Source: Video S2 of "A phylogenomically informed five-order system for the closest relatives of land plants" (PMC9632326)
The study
The authors examine a filamentous green alga from an Austrian peat bog, Mougeotiopsis calospora strain MZCH580, by light, confocal and electron microscopy, and sequence its transcriptome to find its place among the algae related to land plants.

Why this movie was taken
It is part of the basic description of the living alga and is a second example of cytokinesis. An untreated, unbranched filament from culture is filmed in a single panel by time-lapse light microscopy (the matching still series is differential interference contrast). No stain or fluorescent marker is mentioned; the green is the natural colour of the chloroplasts. Interphase cells usually hold one plate-like to half-pipe-shaped chloroplast, a spherical nucleus with a central nucleolus close to it, and a large vacuole; smooth walls bound the cells. The companion movie's legend, to which this one refers, gives six frames per minute (10 s apart), played at 10 frames per second. No clock or scale bar is visible in the supplied frames; filaments of this strain are 10–15 µm wide.

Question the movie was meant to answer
How does a cell in the filament divide, and what do the cross wall, chloroplast and nucleus do during division?

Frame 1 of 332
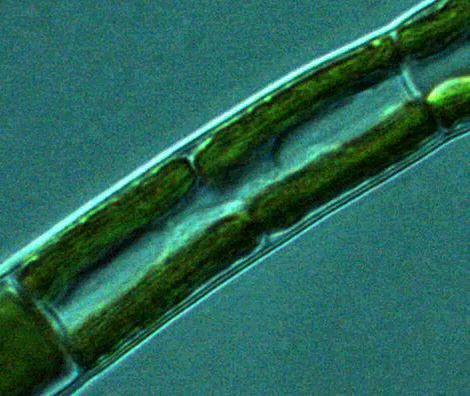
Each Mougeotiopsis cell in this unbranched filament is a walled cylinder that shares flat cross walls with its neighbours, so the filament lengthens as its cells grow and divide crosswise. Most of the volume is vacuole, and a thin layer of cytoplasm carries the nucleus and a single half-pipe-shaped chloroplast. In this optical section the chloroplast of the central cell probably appears as two dark bands along opposite side walls, with clear vacuole and cytoplasmic strands between them. To divide, the cell must split its nucleus, partition that chloroplast and build a new wall across a space under turgor. The movie asks in what order and by what route it does so.

The central cell has already begun cytokinesis. About halfway between its two complete cross walls, small wedges project inward from both side walls, as expected if a ring-shaped septum is growing from the periphery toward the centre. The chloroplast is indented or interrupted at the same level on both sides, so its partitioning appears closely tied to the ingrowing septum. The middle of the cell is still open, crossed by cytoplasm. A curved boundary just beyond the division plane could be a nucleus or a vacuole margin, so the stage of mitosis cannot be read yet.

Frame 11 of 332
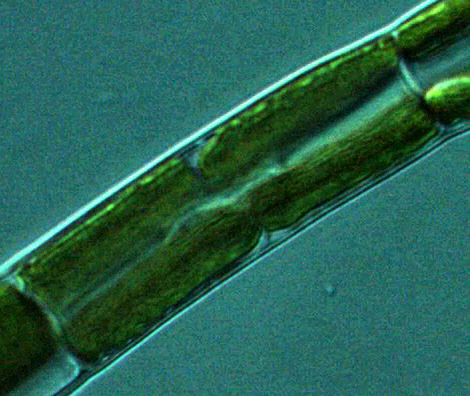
The dividing cell's chloroplast fills more of this optical section, while the septum advances little, if at all. Over about 100 s, at the companion movie's frame rate, the two chloroplast bands broaden smoothly toward each other, until only a narrow clear cleft separates them. Growth is unlikely to add that much chloroplast in under two minutes. More likely the half-pipe is turning or its margins are shifting; related *Mougeotia* reorients its chloroplast in response to light by an actin-based mechanism. A drift in focus toward the curved face of the plastid would look similar, and the chloroplasts of neighbouring cells also change in appearance, so true movement is unproven.

The septal wedges keep their positions on both side walls, and the chloroplast remains notched beside them, which supports their spatial coupling. A dark line now extends from one wedge, but no wall crosses the centre. The curved boundary has become obscured, leaving nuclear stage unresolved.

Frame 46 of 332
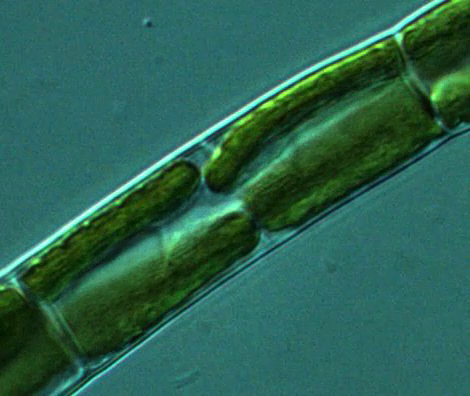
The chloroplast appears to roll around the cell's long axis, and both halves of the dividing cell turn together. The expanse along one side wall first becomes broad and pale while the opposite one narrows. Over the last three minutes or so this reverses, leaving a thin edge-on band facing a broad sheet. Such a reciprocal, reversible change rules out the broadening in the earlier note being growth, and fits a half-pipe turning better than simple focus drift. The plastid of the cell beyond the upper half swings as well, but it reverses at different times. Rolling of the whole filament is therefore unlikely to be the main cause, and plastid movement inside still walls fits better.

The new view shows the partition more clearly: at the septum the plastid ends in rounded lobes with a clear gap between them on one side, while on the other side they still meet at a narrow waist. Turning in step is what a plastid that is still joined would do. The septum shows no measurable advance in about six minutes, so ingrowth is slow. Pale cytoplasm with a strand lies beside the division plane, but no nucleus is identifiable.

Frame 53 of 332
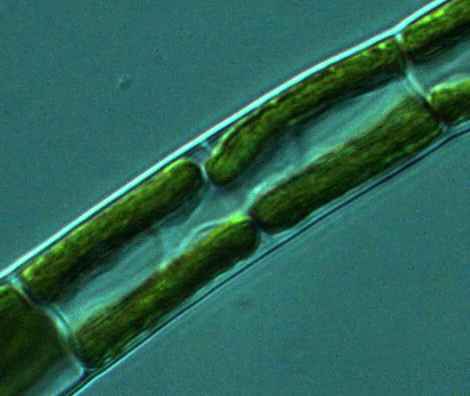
The plastid halves keep turning together and now present both margins nearly edge-on. In about 70 s, the broad sheet along one side wall narrows smoothly in both halves to a thick band, leaving two bands flanking clear vacuole and cytoplasm, much as at the start. Such a rapid return again argues against growth or shrinkage. Clear space opens in the neighbouring cells at the same time, so a focus change or some filament rolling could contribute here, although one neighbour had been turning out of phase with this cell until now.

The opened view reveals cytoplasm bridging the division plane through the unfinished septum. A faint curved boundary crosses each half at a roughly similar distance from the septum; the one in the upper half emerges gradually as the plastid clears. These are probably vacuole margins enclosing a central cytoplasmic bridge, though they could be edges of daughter nuclei. No nucleolus or spindle is visible to decide. On one flank a gap separates the rounded plastid ends, but on the other they still touch at a narrow waist beside the septum. One septal arm ends about a third of the way across the filament, with no clear advance.

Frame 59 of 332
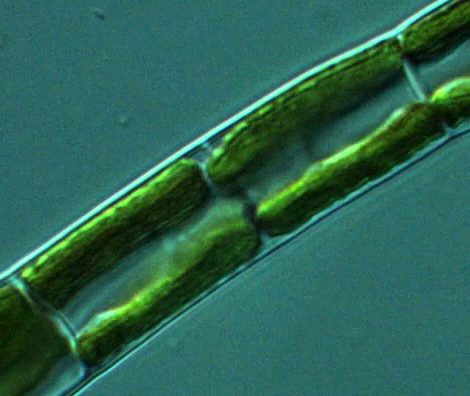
The last visible plastid link between the two halves gives way. On one flank the plastid ends had met at a narrow waist beside the septum; over the last half minute or so a gap opens through that waist and widens to roughly a tenth of the filament's width. Space now separates the ends on both flanks, with only clear cytoplasm between. This fits the ingrowing septum pinching the plastid in two, but whether the wall cuts it or follows its own constriction is not shown. A focus shift probably contributes, since the established cross wall beyond the upper half sharpens as cytoplasmic detail fades, and a thin out-of-focus thread could remain.

Both halves still turn the same way. In the upper half, one band widens along its side wall while the opposite band thins to a bright-edged margin, as in a turning half-pipe. In the lower half one band also widens, but near the septum the opposite band gradually spreads a blurred lobe toward the central cytoplasm, so the plastid is bending or twisting as it turns.

Both septal arms seem to reach slightly farther inward, one of them as a dark slit between the parted plastid ends. An off-centre view of a ring-shaped septum would look the same, so real ingrowth is unproven. The curved boundaries blur, and no nucleus can be identified.

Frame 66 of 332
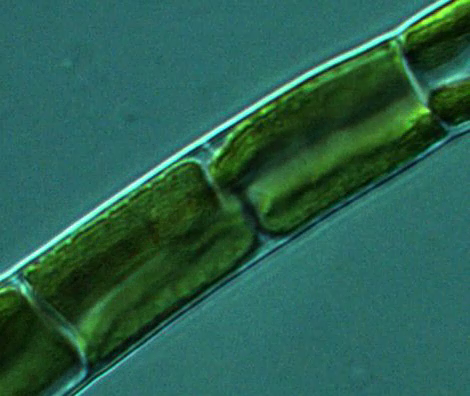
The two plastid halves stop turning together. In the lower half, the dense layer keeps advancing from one side wall across the clear vacuole, and the pale lobe near the septum extends along the cell to meet it, leaving only a thin seam. In the upper half, the movement reverses over the same 70 s: a pale sheet spreads from the opposite side wall and the dense band begins to draw back. The halves had turned in step until about a minute ago, and they lose step just after the waist between them parted. This is what would be expected if that link had coupled them, although chance timing cannot be excluded. A slow drift toward the plastid's curved face may add to the closing of the clear space.

One septal arm now reaches about half-way across the filament, against about a third some two minutes earlier. A ring viewed nearer its rim would also look longer, so the amount of true ingrowth remains uncertain. The plastid ends stay separated along the visible septum. A faint rounded contour emerges beside the septum in the lower half; it may be a plastid fold or an overlying nucleus, and no nucleolus identifies it.

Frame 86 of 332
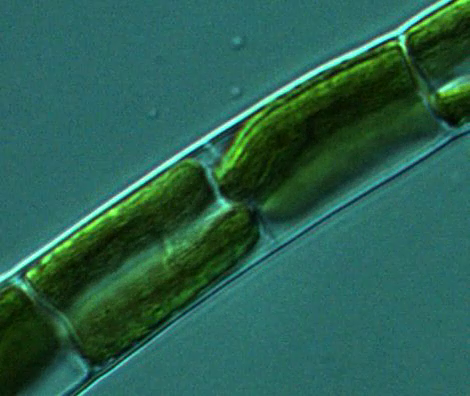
The two plastid halves now turn clearly out of step, which points to chloroplast movement inside the cell. After about 70 s, their narrow, edge-on bands lie against opposite side walls, whereas earlier both lay on the same side. Over the next two minutes both bands broaden inward. The upper half's pale sheet recedes, exposing clear space along one wall, while the lower half's broad sheet narrows and a central cleft opens. Rolling of the whole filament cannot create this offset. The plastids are probably separate, or joined only by a flexible bridge. In related *Mougeotia*, actin filaments rotate the chloroplast around the cell axis (PMC4853393); here that is untested.

One arm of the septum now appears as a sharp line reaching about mid-cell, but it reached nearly as far before, so clearer viewing may explain it. Plastid lobes still crowd the centre, hiding whether the septum is closed. The rounded contour in the lower half gives way to a short boundary across the cleft at a similar position, favouring a cytoplasmic or nuclear margin over a plastid fold.

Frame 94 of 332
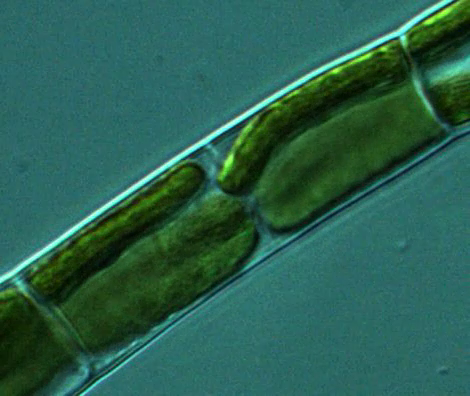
The two plastid halves come briefly into step, each presenting a narrow edge-on margin along the same side wall and a broad face across the rest of its half-cell. Over about 80 s, the pale sheet in the upper half spreads to the opposite side wall while its thick band thins. In the lower half, one band also narrows, and the other broadens across the central cleft. These reciprocal changes fit turning half-pipes, not growth. The lower plastid had already been swinging this way for more than a minute when the upper one reversed to join it, so this is an overlap of two separate swings rather than a sign that they are coupled again. A neighbouring cell's clear vacuole widens too and its cross wall sharpens: its plastid is probably turning as well, and a focus shift may contribute.

The upper sheet now shows a rounded end, set apart from its partner at the septum, strengthening the case for separation there. Near the centre, however, the lobes almost touch, so a remaining bridge cannot be excluded. The septum shows no clear advance, and the overlying plastid obscures the boundary in the lower half, leaving the nuclei unresolved.

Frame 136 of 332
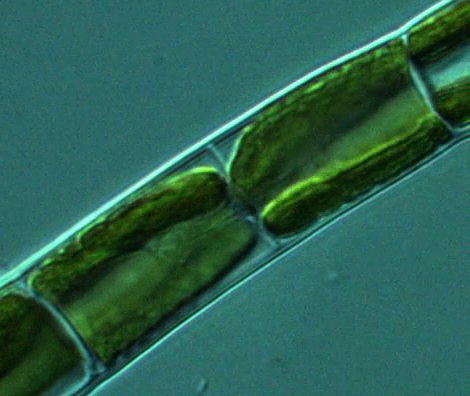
The two plastid halves now swing on different schedules inside walls that stay put, good evidence that the daughter chloroplasts are moved separately within their own half-cells. Over about seven minutes, the upper plastid swings from an edge-on band on one side wall to one on the opposite wall, returns, then swings across again. Meanwhile the lower plastid makes one slower excursion: it draws away from one side wall, exposing clear space, then spreads back as a pale sheet. The neighbours' plastids rock too, through smaller arcs and at other times. A filament rolling as one rod would turn every cell together, so rolling cannot explain this. Rocking is also not peculiar to the dividing cell. Actin-based rotation, known in *Mougeotia* (PMC4853393), probably drives it, but is untested here.

The septum's two arms are now aligned and sharper, and plastid ends press against both sides, so closure may be near; the centre stays obscured, and a thin central plastid bridge remains to be excluded. A crease moves with the lower plastid, probably a fold, though a nucleus beneath it is possible.

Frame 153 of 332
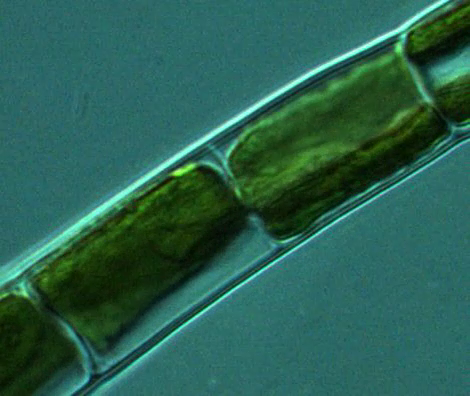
The two daughter chloroplasts now withdraw from opposite side walls, which strengthens the case that each moves separately within its own half-cell. Over about 170 s, the lower plastid's edge-on band spreads into a broad, dense face while its other margin retreats steadily, exposing a clear strip along one side wall. The upper plastid pulls away from the opposite wall; its remaining band thickens, then narrows slightly at the end. Plastids in both neighbouring cells shift as well, each at its own time and over a smaller arc, so the filament is not simply rolling. Actin-driven motility remains a guess, borrowed from *Mougeotia*.

The crease in the lower half shifts toward the retreating margin and becomes a rounded contour near the septum, so my earlier claim that it moves with the plastid was too simple. It could be a nucleus pressed against the plastid or a fold on its other face; no nucleolus is visible.

Both septal arms look clearer and nearly meet, but a dark junction between them still hides whether the wall is closed.

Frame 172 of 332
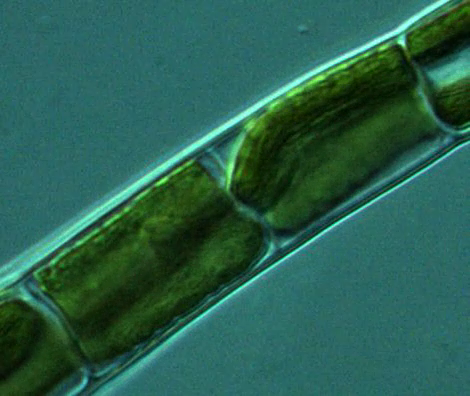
The two daughter chloroplasts keep turning on separate schedules, and the septum between them now looks closed or nearly so. The upper plastid swings first: within about 100 s, the thick band along one side wall gives way to an edge-on band along the opposite wall. Over the next 90 s that band broadens inward and the pale sheet retreats, opening a clear strip. Meanwhile the lower plastid spreads steadily back over its own clear strip. A bright margin travelling along the upper plastid before the swing suggests a flexible sheet that twists as it turns, rather than a rigid half-pipe.

As plastid lobes leave the centre, the dark junction gives way to a pale, sinuous line running almost from wall to wall. This is probably unveiling rather than rapid ingrowth, so closure could have come earlier, and a small pore cannot be excluded. The bends suggest a thin, pliable young wall. The lower half's contour shifts toward mid-cell and fades into a dark patch; its identity as nucleus or fold remains open.

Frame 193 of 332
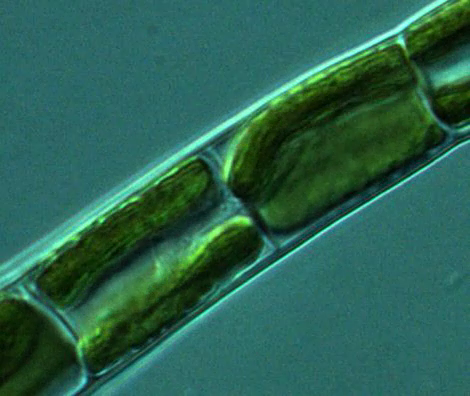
The lower daughter cell's chloroplast turns until both its margins are edge-on, exposing the cell interior. Over about 210 s, a cleft opens near the older cross wall, then lengthens to reach the septum about two-thirds of the way through. Near the end, a pale fringe spreads back from one band. Meanwhile the upper plastid's dense band broadens inward, then narrows again as its pale sheet spreads toward the opposite wall. Each chloroplast keeps its own schedule, and the progressive opening fits a twisting sheet.

The contour in the lower half persists as a short line across the cleft after the plastid parts, so a plastid fold, which I had kept open, is now unlikely. It probably marks the vacuole's edge against cytoplasm gathered beside the septum. That cytoplasm could hold the daughter nucleus, but no nucleolus shows.

The septum now runs almost straight between the side walls, its bends easing as the lower plastid's lobe withdraws. Plastid pressure probably bent a pliable wall; a small central pore remains possible.

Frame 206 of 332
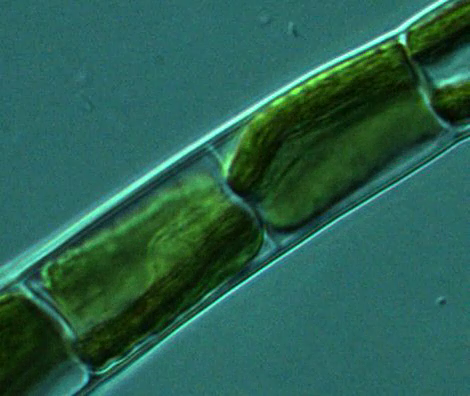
The lower daughter's chloroplast swings from edge-on to face-on. Over about 130 s, the band along one side wall broadens and pales across the cleft, closing it two-thirds of the way through, while the opposite band stays dense. The sheet's free margin then leaves the side wall, exposing a clear strip. The upper plastid changes little until the end, when its pale sheet retreats from the opposite side wall. This again fits separate daughter plastids turning independently.

The short line in the lower cleft stays in place as the sheet slides across it, and opens into a dome-shaped boundary around finely textured material reaching back toward the septum. That supports cytoplasm gathered beside the new wall, probably holding the daughter nucleus, though no nucleolus confirms it.

The septum bends again as the lower plastid's rounded end presses close, supporting a thin, pliable wall. Its pale line looks continuous between the side walls, but a tiny pore could escape detection.

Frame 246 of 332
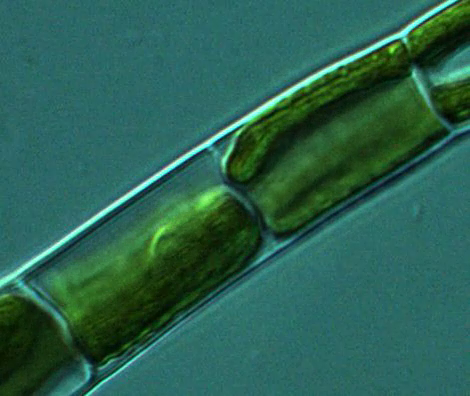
The two daughter chloroplasts rock out and back, at first with almost the same timing but in mirror image. Over about 130–200 s, the dense bands in both halves broaden from opposite side walls into wide faces; the upper plastid leaves the opposite side wall, opening a clear strip, then swings back until its pale sheet reaches that wall. The lower plastid's pale sheet also reopens, but near the end its dense face broadens again while the upper band keeps thinning. Opposed turns followed by parting favour separate plastids, although the shared timing could reflect a common stimulus, and a late focus shift may contribute. Actin-driven movement remains a guess.

A sinuous contour briefly crosses the upper plastid at its farthest excursion, at a distance from the septum similar to the lower half's persistent dome. Cytoplasm may therefore be gathered beside the new wall in both daughters, possibly around their nuclei, though no nucleolus is visible.

The septum stays continuous to the eye with no clear advance. It straightens while the upper plastid is drawn back, then bends again as that plastid's rounded end swings back against it. Visible ingrowth therefore seems finished, without ruling out a tiny pore.

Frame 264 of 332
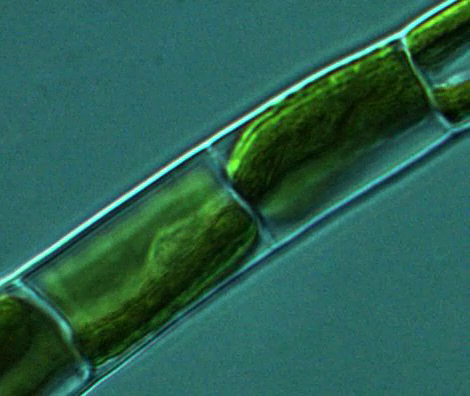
The two daughter chloroplasts both reverse their turn within about 180 s, the upper one first. Its dense band broadens from one side wall after about 60 s, while its pale sheet withdraws from the opposite wall and opens a clear strip. The lower plastid's dense face first keeps widening; then, over the last minute or so, it narrows to a band as its pale sheet spreads back over the clear strip. In both, the dense layer ends up moving one way across the cell and the pale layer the other, as in half-pipes turning in the same sense. A lag between similar turns could give this pattern, so this stretch alone does not prove independence. The neighbouring plastids rock through smaller arcs with reversals of their own, so rolling of the filament cannot explain it.

In the lower daughter, the finely textured dome stays near mid-cell as the plastid moves past it, strengthening the case for gathered cytoplasm, probably around a nucleus, though no nucleolus is clear.

The septum straightens as the upper plastid's lobe withdraws, again suggesting a pliable wall. No gap is visible.

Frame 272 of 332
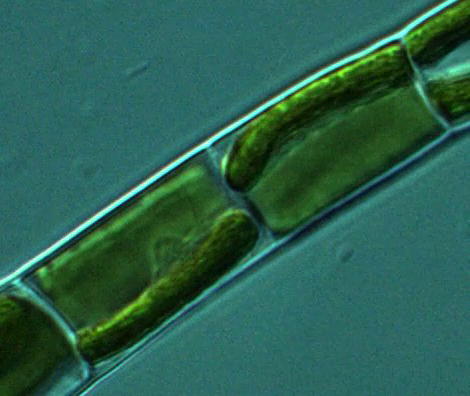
The two daughter chloroplasts now turn in opposite senses, each ending with a narrow edge-on band against an opposite side wall. In the upper daughter, the pale sheet sweeps to its side wall within about 40 s, covering the clear strip, while the dense face shrinks steadily to a band over 80 s. In the lower daughter the dense layer keeps narrowing the other way. One rolling filament or one rigid plastid could not do this. The upper plastid has reversed again while the lower carries on, so the shared sense in the previous note was brief; a lag still cannot be excluded.

As the lower band thins, the textured dome shows more clearly, nestled against the plastid with strands toward the septum. This fits a nucleus in its cytoplasm, though no nucleolus is visible. A long, striated contour along the upper plastid is probably cytoplasm too, or its inner margin.

The rounded plastid ends stay separated by the septum, with no bridge visible.

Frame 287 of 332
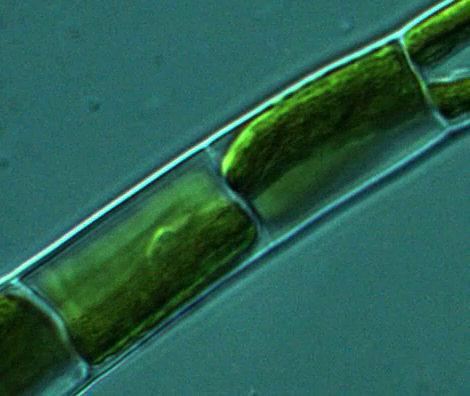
The two daughter chloroplasts stay edge-on against opposite side walls for about a minute, then both swing back inward in opposite senses over about 80 s. The lower one starts first: its dense band widens toward mid-cell while its pale sheet draws off the far wall. The upper band follows about 30 s later, and its pale sheet leaves the other wall; clear strips end up on opposite sides. A focus change may exaggerate the broad faces but cannot easily open those strips. Mirror-image turning strengthens the case for two separate plastids and weakens the lag I left open, although the close timing could reflect a shared stimulus.

As the lower plastid's dense face passes behind or over it, the dome holds its place and sharpens into a bright arc. It therefore probably outlines cytoplasm around a nucleus rather than a plastid edge, though no nucleolus shows.

The septum remains visibly continuous, bending where the broad plastid ends press against it, with no measurable advance.

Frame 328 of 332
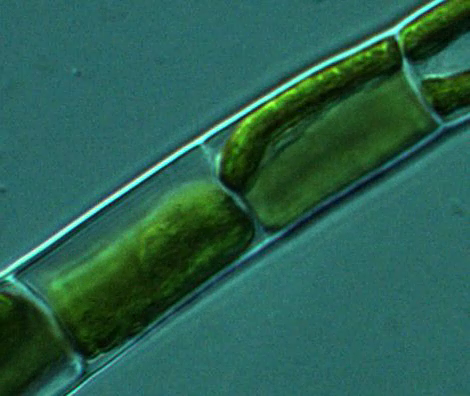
The two daughter chloroplasts now rock in the same sense, each out and back over about 270 s. In both, the dense layer first moves toward one side wall while the pale layer moves toward the other. Both then reverse, and later repeat the first swing, so the final view resembles that of about four minutes earlier. The lower plastid leads: it starts back while the upper is still a narrow edge-on band. Earlier the same pair turned in mirror image, so the lag between them is not fixed; two plastids with their own rhythms, drifting in and out of phase, fit better than a standing coupling. The neighbouring plastids rock too, one of them swinging far across its cell, at times that match neither daughter. Rocking is therefore a habit of the whole filament rather than of division, but the filament itself is not rolling; actin as the motor remains a guess.

About half-way through, as the lower dense layer narrows, the dome reappears as a bright arc with a small rounded body inside it for about 40 s. This fits a nucleus with its nucleolus in gathered cytoplasm, though a cytoplasmic inclusion could look similar. The returning dense layer hides the body again and leaves nested curved contours.

The sinuous septum stays visibly continuous with rounded plastid ends on each side, so cytokinesis looks complete at this resolution.

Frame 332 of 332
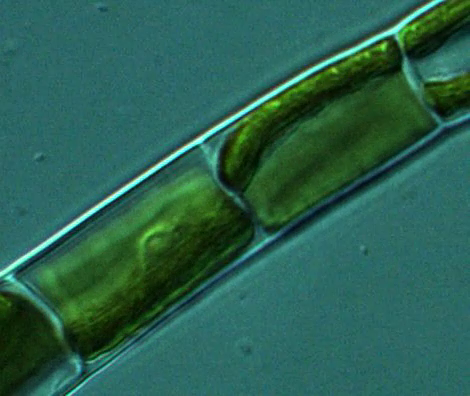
The lower daughter's chloroplast keeps turning while the upper one pauses edge-on, so even a pair that had been rocking in step do not share every movement. Over about 40 s, the lower plastid's pale layer spreads smoothly toward one side wall, narrowing the clear strip there, while its dense layer draws toward the other. The upper plastid's band thins only slightly.

As the dense layer slides off the dome, the arc sharpens in place and a small rounded body comes back into view inside it during the last 20 s. It had shown in the same place about two and a half minutes earlier, when the plastid stood in a similar position, so it is a persistent structure uncovered by the moving plastid rather than something newly formed. This supports a nucleus with its nucleolus, lying close to the plastid as in interphase cells. A cytoplasmic inclusion could look similar; a pyrenoid is unlikely, since this genus is described as lacking them.

The septum stays bent and visibly unbroken. The movie therefore ends with two walled daughters, each with its own chloroplast, but nuclear division itself was never resolved.

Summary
Mougeotiopsis lengthens its filament by intercalary division: a walled cell splits its plastid and builds a cross wall inward from its side walls. Times assume 10 s per frame.

At the start, short septal wedges already project from both side walls at mid-cell. The chloroplast is interrupted at that level on one flank and notched on the other, where its halves still meet at a narrow waist. For about nine minutes the two halves turn in step. The waist parts at about 9.5 min (frames 56–58), and by about 11 min (frame 66) the halves have lost step. One septal arm reaches about half-way across by then, against about a third at frame 53. The arms nearly meet at about 25 min (frame 153). By 28–29 min (frame 172) a line runs almost from wall to wall, and it later looks continuous.

From then on the two daughter chloroplasts turn within minutes, each on its own schedule, inside walls that stay still. The neighbouring cells' plastids rock too, out of phase with them. Actin is a plausible motor, as in *Mougeotia* (PMC4853393), but was not tested. In the lower daughter, a dome-shaped boundary persists and encloses a small rounded body at about 52 and 55 min (frames 312–316 and 332), probably a nucleus with its nucleolus.

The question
The movie answers the question partly. The cross wall forms by ingrowth from the side walls: frame 1 shows wedges, frames 66 and 153 longer arms, and frames 172 to 332 an apparently complete septum. Turning plastids and focus changes hide the centre, so neither the ingrowth rate nor the moment of closure can be read, and a tiny pore could escape detection. The chloroplast is partitioned at the septal plane: its last visible link parts between frames 53 and 59, and the halves turn independently afterwards (frames 66, 136, 272 and 287), though their lobes press close at mid-septum until about frame 176. In the companion movie the plastid's waist narrows to about half its width over some 24 min as the wall grows in, which also fits pinching. Whether the septum cuts the plastid or follows its constriction is unknown, because division had already begun. Mitosis is not resolved; frames 264, 312 and 332 show only a probable daughter nucleus.

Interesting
1. The chloroplasts rock repeatedly, and not only in the dividing cell: the neighbours' plastids do so too, through smaller arcs and with other timing. This makes a movement special to division unlikely and argues against filament rolling. It could be a light response, perhaps to the microscope lamp, or spontaneous motility. I am confident of the movement, but not of its cause. Vary the light, and compare with and without actin or microtubule inhibitors.

2. The halves lose step within about a minute of the waist parting (frames 56–66), so turning in step may report that the plastid is still one piece. Confidence is moderate, because it is one division and the neighbours show that phase can drift by chance. Score the moment of parting and of lost synchrony in many divisions, with chlorophyll imaged in three dimensions.

3. The septum bends and straightens as plastid ends press and withdraw (frames 172–287), suggesting a thin, pliable wall. Confidence is moderate: older cross walls are also curved, and a turgor difference or focus change could contribute. Track curvature in three dimensions with a wall stain, and change turgor osmotically.

4. The dome in the lower daughter holds its place while the plastid slides past (frames 206–332), so something may anchor the probable nucleus independently of the moving plastid. Confidence is low to moderate, because nuclear identity is unproven. Follow a live DNA stain and label microtubules and actin, then disrupt each.

